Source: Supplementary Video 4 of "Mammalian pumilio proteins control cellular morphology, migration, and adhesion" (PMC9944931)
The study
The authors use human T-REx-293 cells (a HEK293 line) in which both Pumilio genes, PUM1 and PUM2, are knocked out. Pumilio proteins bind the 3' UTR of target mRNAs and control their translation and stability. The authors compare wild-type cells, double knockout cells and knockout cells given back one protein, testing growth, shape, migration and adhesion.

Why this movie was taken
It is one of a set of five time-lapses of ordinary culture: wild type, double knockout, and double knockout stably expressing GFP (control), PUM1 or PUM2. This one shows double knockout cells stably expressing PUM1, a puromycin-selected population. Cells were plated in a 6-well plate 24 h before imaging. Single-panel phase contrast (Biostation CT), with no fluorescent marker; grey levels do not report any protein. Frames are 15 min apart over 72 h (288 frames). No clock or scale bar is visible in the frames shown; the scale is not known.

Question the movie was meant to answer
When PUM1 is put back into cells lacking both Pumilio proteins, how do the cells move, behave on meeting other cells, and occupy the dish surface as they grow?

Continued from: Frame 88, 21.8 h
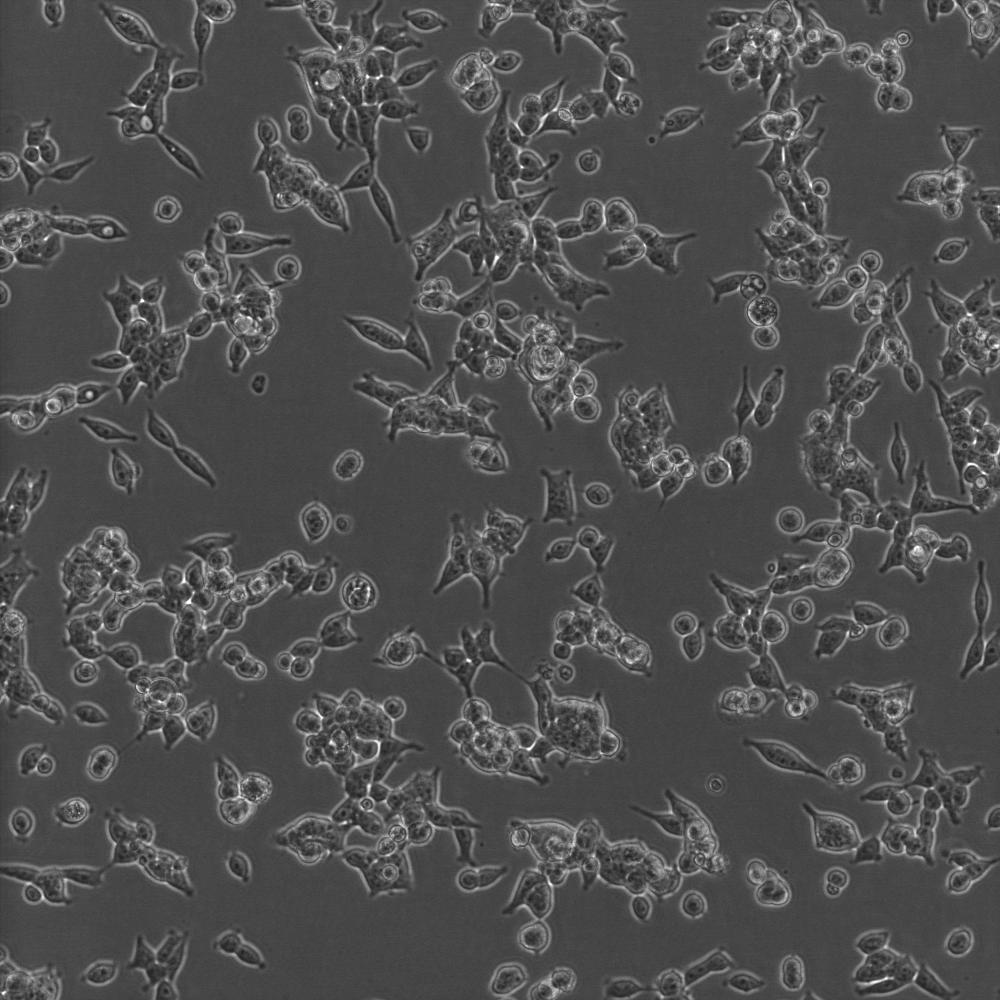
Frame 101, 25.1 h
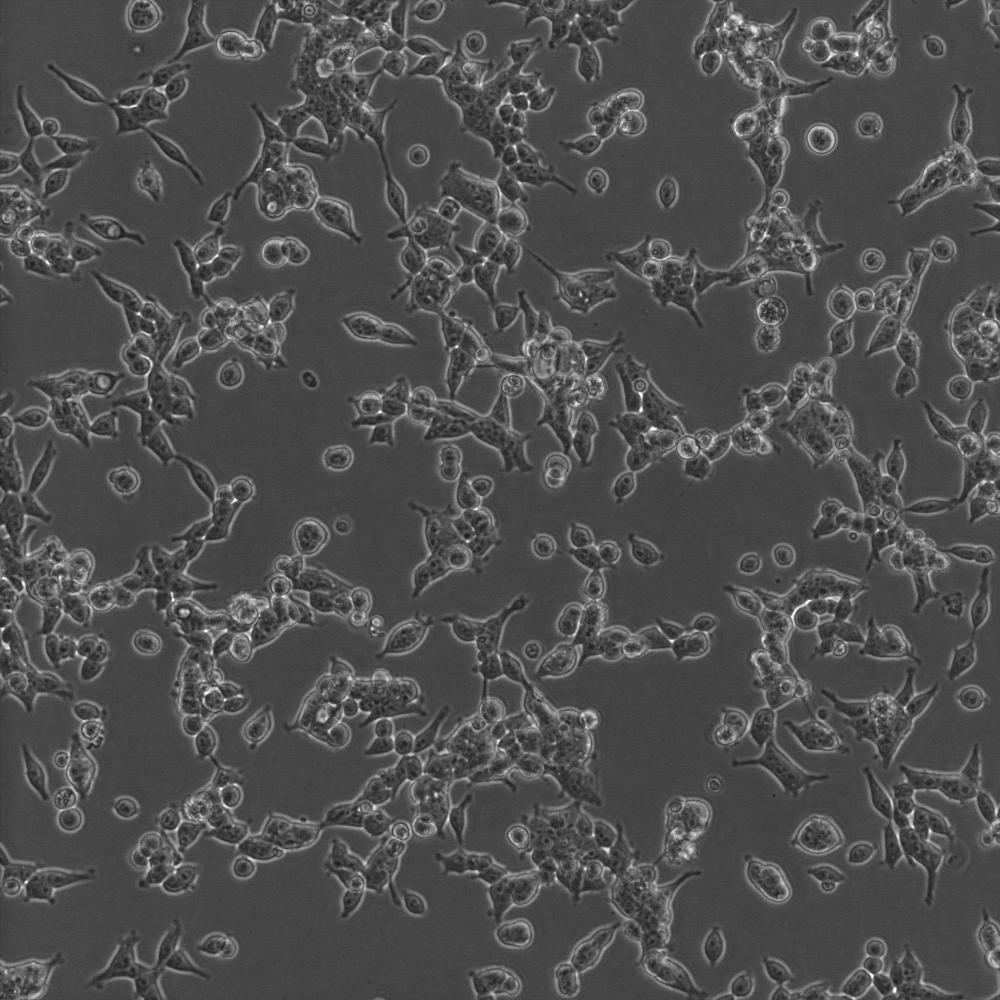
PUM1-expressing cells are now closing networks over longer distances, with spindle-shaped cells spanning the gaps. At left, the loop around bare surface tightens and breaks, leaving its lower cells as a separate clump at 22.8 h. That clump reattaches by 24.1 h to a descending column, and a thin process then reaches the chain below by 25.1 h. The lower chain grew by capture: a three-cell cluster stretched and joined an advancing arm by 23.6 h. Above, a spindle-shaped cell meets a chain rising from the network by 24.6 h. Protrusion probably makes these contacts and cadherin adhesion under tension holds them.

The same remodelling still breaks links. The long irregular column at right separates into several groups, even as a curved chain of rounded cells joins one of these to the patch nearer the centre by 25.1 h. A compact group at lower left lets go of its neighbours. Large bare areas persist inside the mesh, so connection outpaces filling.

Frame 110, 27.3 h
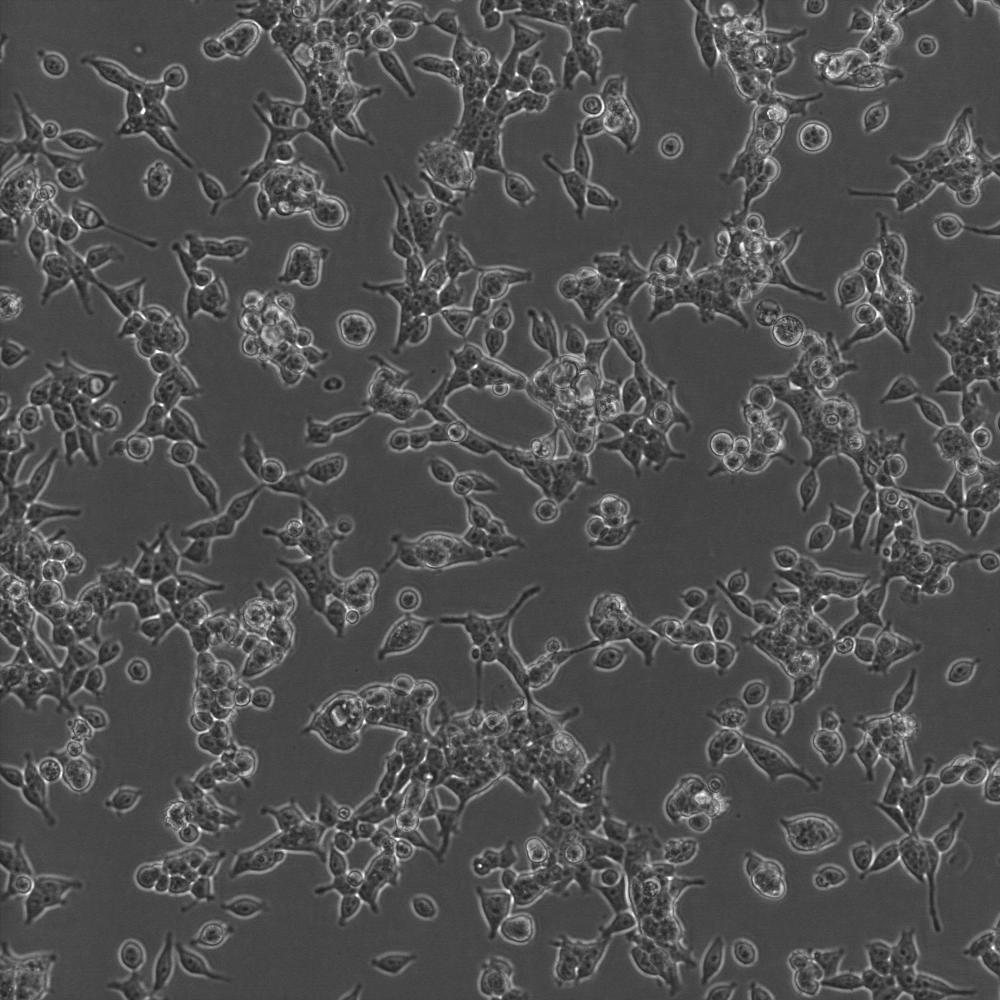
PUM1-expressing cells are now testing how much pull their links can bear, and the network tightens where contacts hold and recoils where they fail. The curved chain of rounded cells at right of centre had just bridged two patches. By 25.6 h a thin, straight process replaces part of it, and the link breaks between 26.1 and 26.6 h. The rounded cells then lie with the right-hand patch, while the spread cells shorten toward the central clump and join it by 27.1 h. This two-sided withdrawal suggests that actomyosin tension exceeded adhesion at the weakest point.

Beside it, the cells around the central clump open a smooth-edged oval of bare surface, as expected of linked cells under tension. Above, a separate, angular solitary cell contacts its neighbour by 25.6 h, keeps reaching the other way until 26.6 h, then draws in. Its group flattens into a band with the adjoining patch. At left, a piled clump leaves its chain by 27.1 h and stays compact. Large gaps persist.

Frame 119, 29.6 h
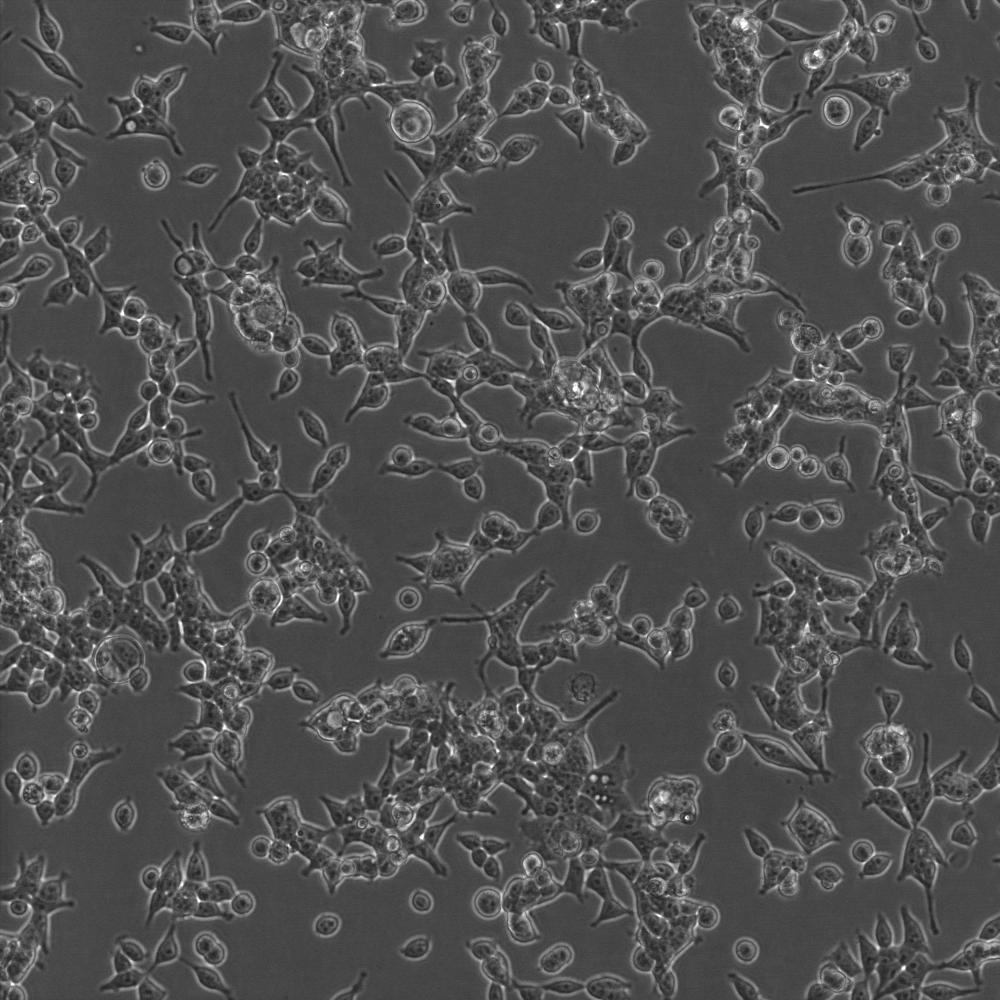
The PUM1-expressing cells now restore links that had failed or been missing, so the central network gains branches. A chain of spindle-shaped cells rises from the central clump and meets the flattened band above by about 28.6 h. The contact then holds, and by 29.6 h a stretched cell bridges the two groups. The clump rounds up behind its radiating cells as the oval opening narrows and loses its smooth edge, probably because tension is redistributed through the new attachments.

At left, the compact clump that had left its chain now contacts cells on both sides and joins the central network, so its isolation was temporary. At right, a rounded side clump flattens into an arch continuous with the long column, leaving a few round cells behind.

A cell at the upper right edge steadily lengthens a thin process while staying attached to its group. Above centre, a granular mass becomes a large round, vacuole-like body, possibly a swelling, dying cell. Large gaps remain.

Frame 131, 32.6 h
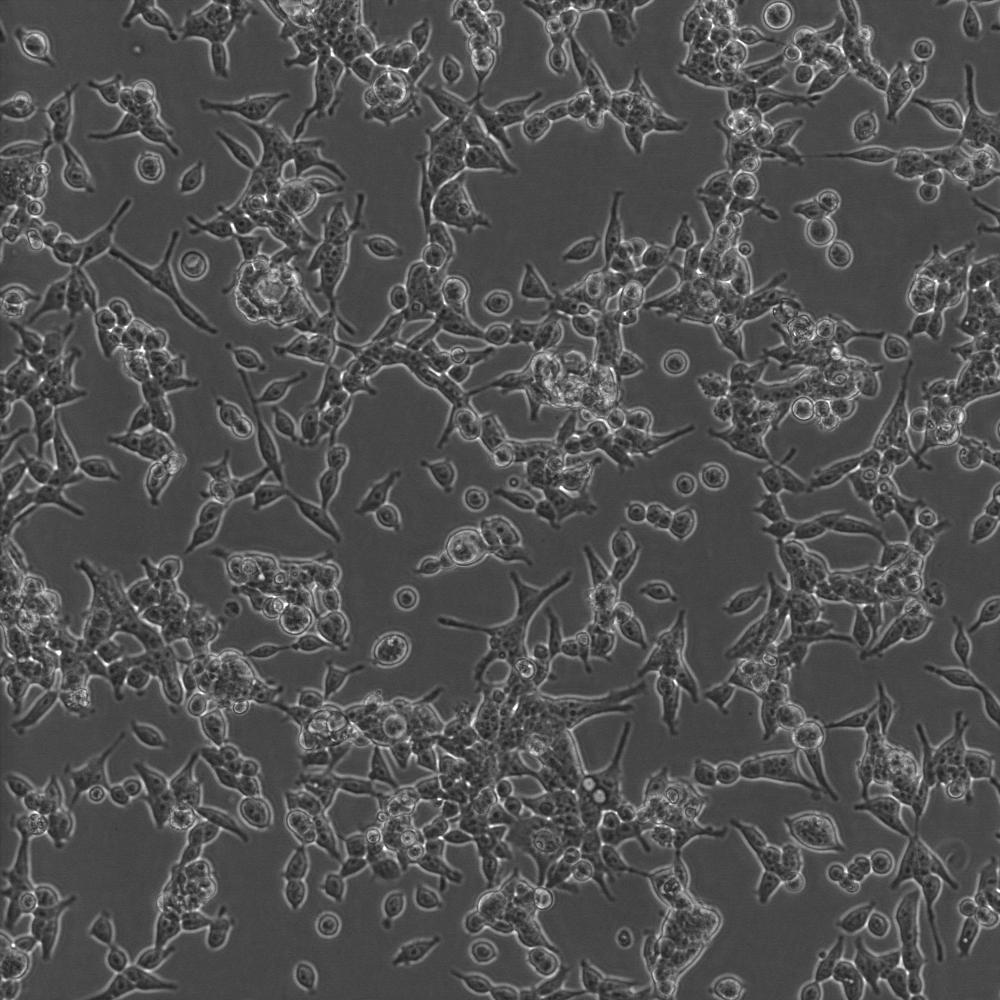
PUM1-expressing cells are now replacing broken links with new ones, so the mesh stays connected while its routes change. At right, the arch lets go of the long column by 30.6 h and draws into a compact patch, as expected if actomyosin tension overcame that junction. By 31.1 h its other end is joined to a chain running down to neighbouring groups, while a process from the upper column reaches its top. By 32.6 h cells bridge that gap and the patch has pointed, spreading edges.

The cell lengthening its process from the upper right edge reaches this upper column by about 31.1 h. The contact appears to persist as the process thins and the cell body advances, so protrusion can precede body movement.

At left, one group withdraws from the spindle-shaped cells above it and compacts. The vacuole-like body collapses between 31.6 and 31.9 h into a cluster of rounded, cell-sized lobes that then persists. Its abrupt collapse and these lobes fit a fluid-filled cavity bounded by several cells emptying at once, though bursting of one giant dying cell is not excluded. Large gaps remain.

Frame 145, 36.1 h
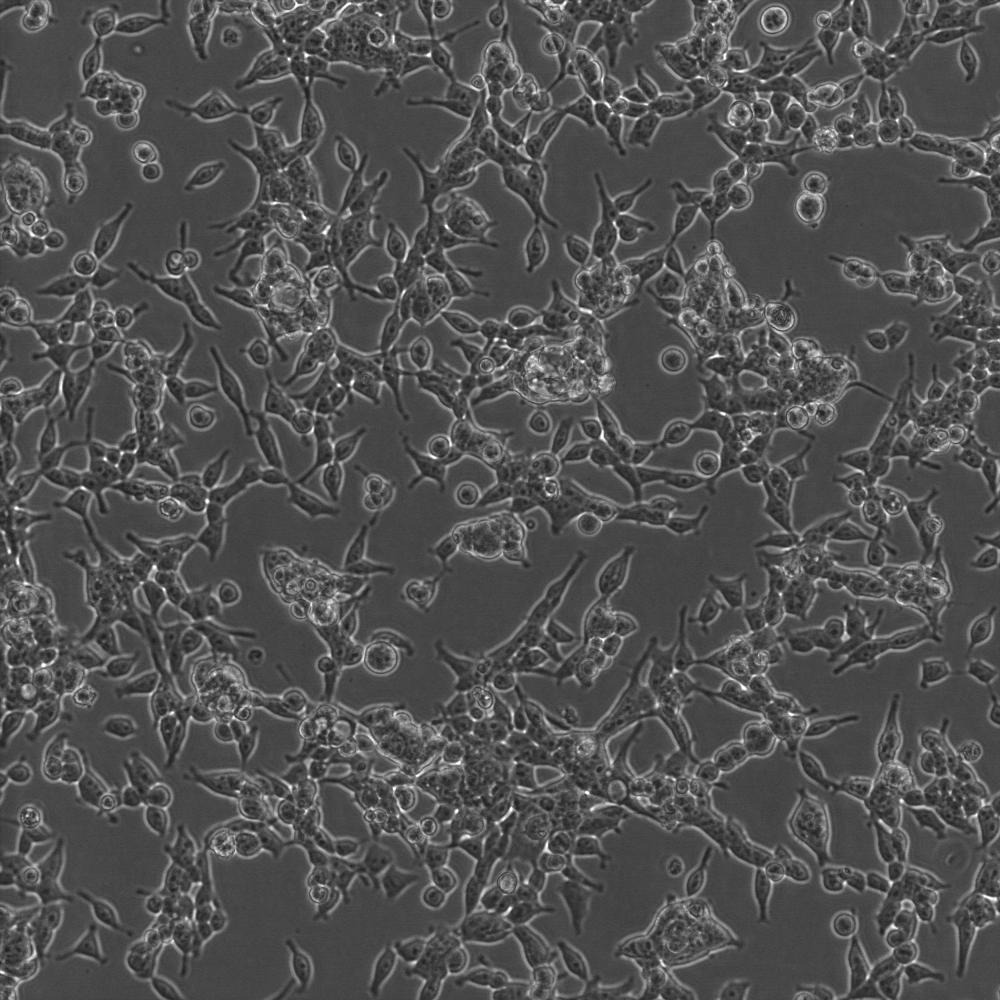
PUM1-expressing cells are now adding cells while bringing separate branches into one mesh. Near the right-hand patch, a cell attached to a process lets go and rounds up by 33.1 h. It is a round pair in the same place by 34.9 h and two flattened, angular neighbours by 36.1 h, which is strong evidence of division and respreading.

The long process at upper right stays linked through 34.9 h, and by 36.1 h a chain of cell bodies replaces most of it, supporting the idea that a thin protrusion can come before cell occupation. Below, the column compacts against the patch and draws its link to the cells above into a taut strand. The patch sends another thin process toward the right-hand network, probably combining actomyosin tension with actin-driven reach.

At left, previously separate strings form a long chain, and at lower centre spread and rounded cells now connect the central network to the right-hand column. The mass near the centre becomes more compact, and large gaps persist.

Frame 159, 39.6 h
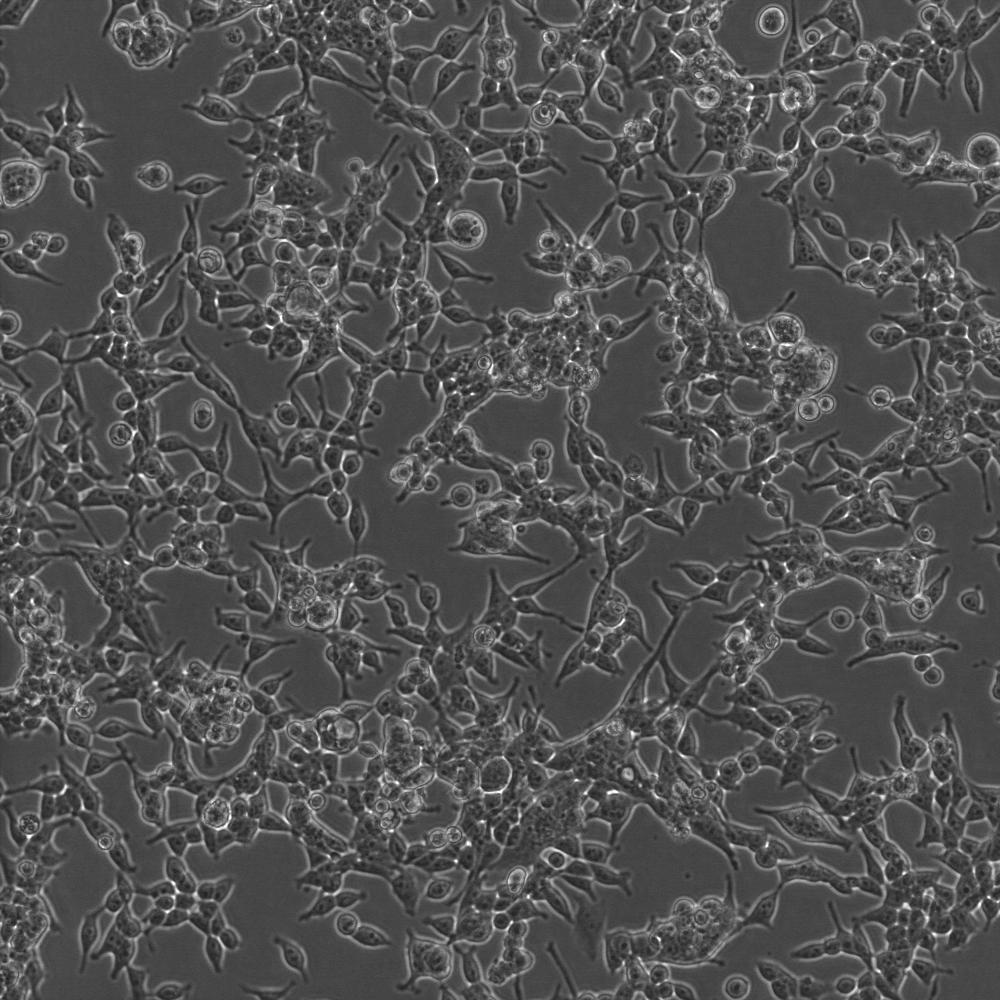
The PUM1-expressing cells are now flattening piled masses and dividing, which turns stored cells into covered surface. The bright, piled mass near the centre stays compact until 36.6 h, is much lower by 37.4 h and forms a broad, granular patch by 39.6 h. Renewed integrin grip and outward crawling probably overcame the tension that had kept it heaped, so compaction is reversible. In the bare gap beside it, a cell that has sat round in one place since about 32 h becomes a round pair between 36.4 and 36.6 h, as expected of cytokinesis. It was round for longer than mitosis usually lasts, so it was probably unspread beforehand, and poor spreading does not prevent division.

Below, cells reaching upward from the lower network meet the central band by 39.6 h, while the compact group beside that band flattens and sends out pointed edges. At upper right, a cluster of round cells in the open gap touches the strand above by about 36.6 h. Within an hour its largest cell flattens, becomes triangular by 38.4 h and bridges two groups by 39.6 h, so contact with neighbours may help a cell gain grip.

The right-hand patch instead loses its outgoing process by 39.1 h and rounds its margin, as a failed tether would. Bare gaps persist.

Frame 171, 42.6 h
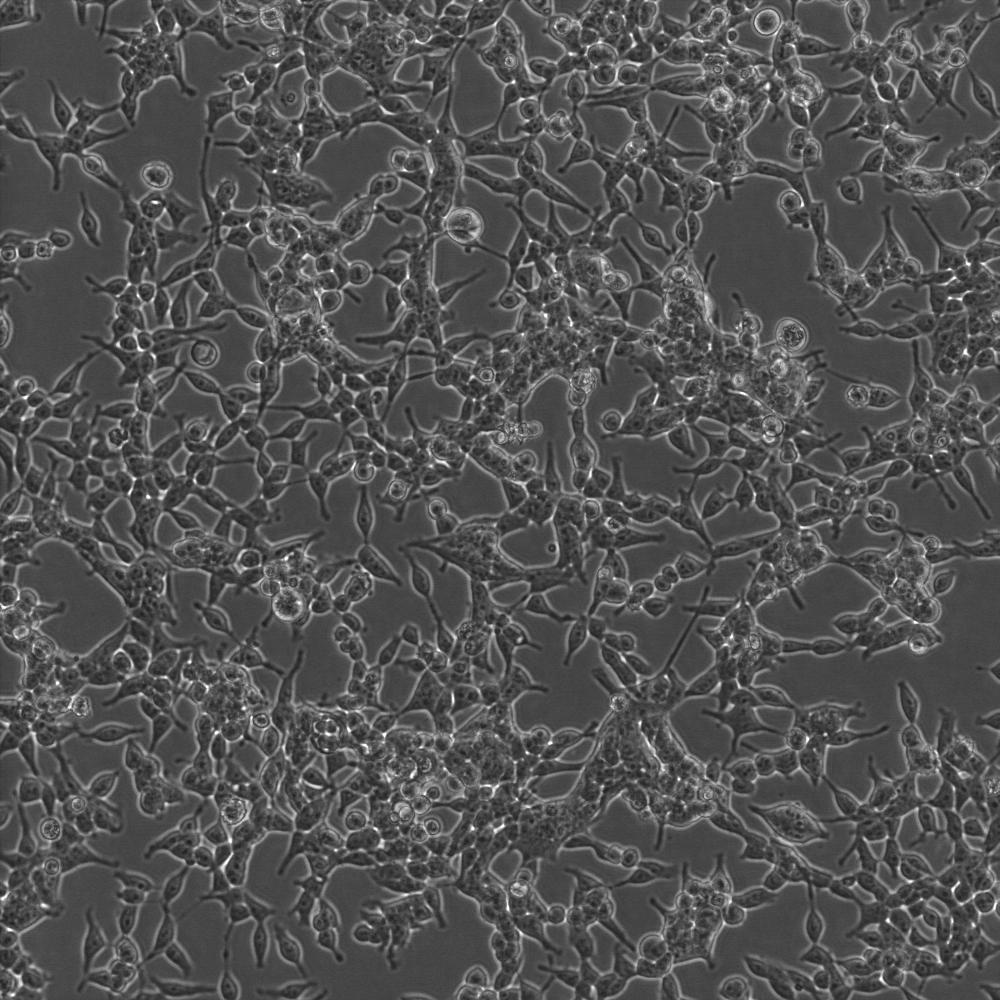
The PUM1-expressing cells are now fusing their two large central masses, so the middle of the mesh becomes a broad patch instead of patches joined by threads. A pointed cell at the edge of the flattened central patch reaches toward the right-hand patch. Cells bridge the gap by about 41.1 h, and the bridge then thickens into a wide connection by 42.6 h. The small clump above is drawn into the same patch. Actin protrusion probably makes the first contact, after which cadherin adhesion lets more cells crowd in.

The right-hand patch, which had rounded its margin after losing its process, flattens by 42.6 h and sends out pointed edges, while cells fill the openings beneath it. Its retreat was therefore temporary. At upper left, a piled clump also becomes an angular, spread patch, whereas the lower-right patch shortens.

A ragged, granular cluster below the central patch by about 42.1 h may be a dying cell. Large gaps persist around the mesh.

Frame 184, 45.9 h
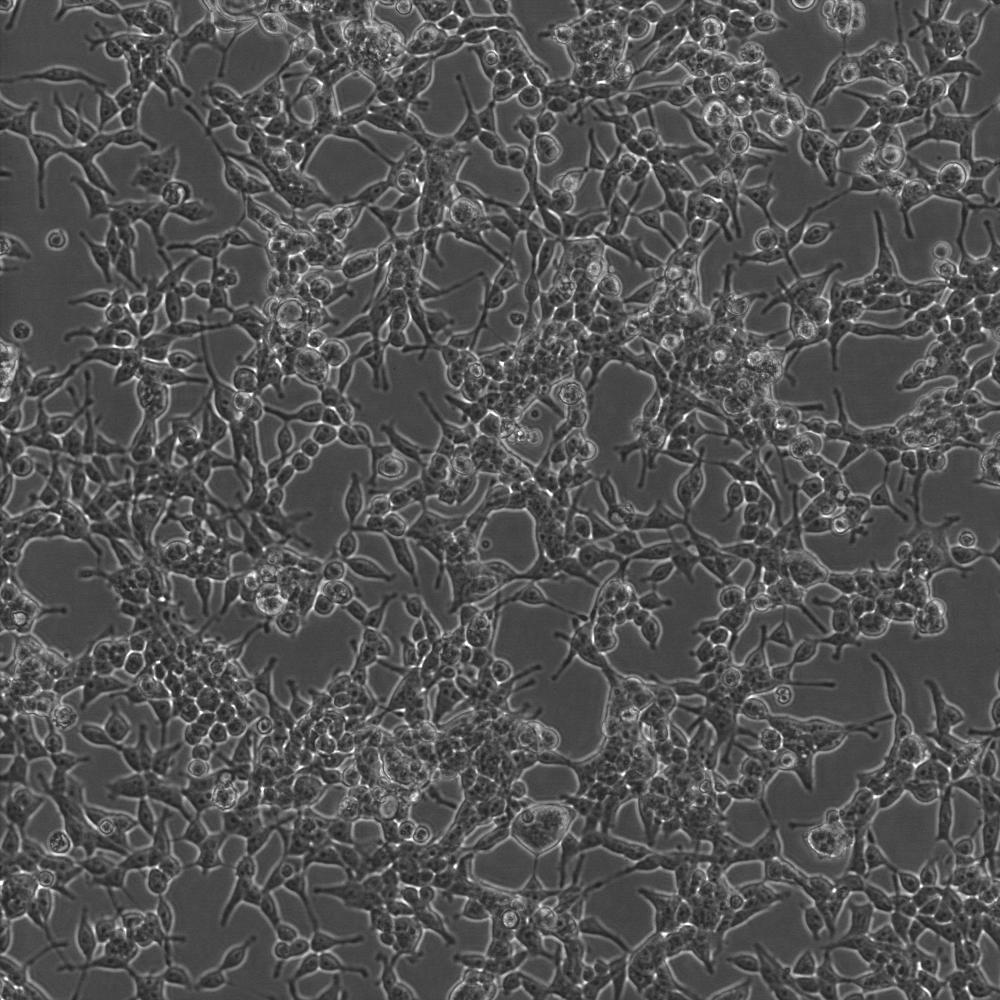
PUM1-expressing cells are keeping the central masses joined while tightening them, so cover is gained at some edges and lost at others. The connection formed by 42.6 h persists, but the spread cells below the right-hand patch draw in mainly between 44.2 and 44.9 h, enlarging the gap beneath. The beaded chain under the central patch lets go by 44.2 h, leaving a smooth, concave patch margin. The chain then shortens and lies against that margin again by 45.4 h. Actomyosin tension is probably exceeding substrate grip locally, while cadherin junctions keep most cells together.

Toward the right, spreading continues: cells now link the right-hand patch to the neighbouring network, enclosing bare surface, and a few occupy the open gap above.

At lower right, a large, flat cell becomes tall and round by 43.7 h and is ragged and granular by 45.9 h. Mitotic rounding is possible, but no division is resolved and it may be dying.

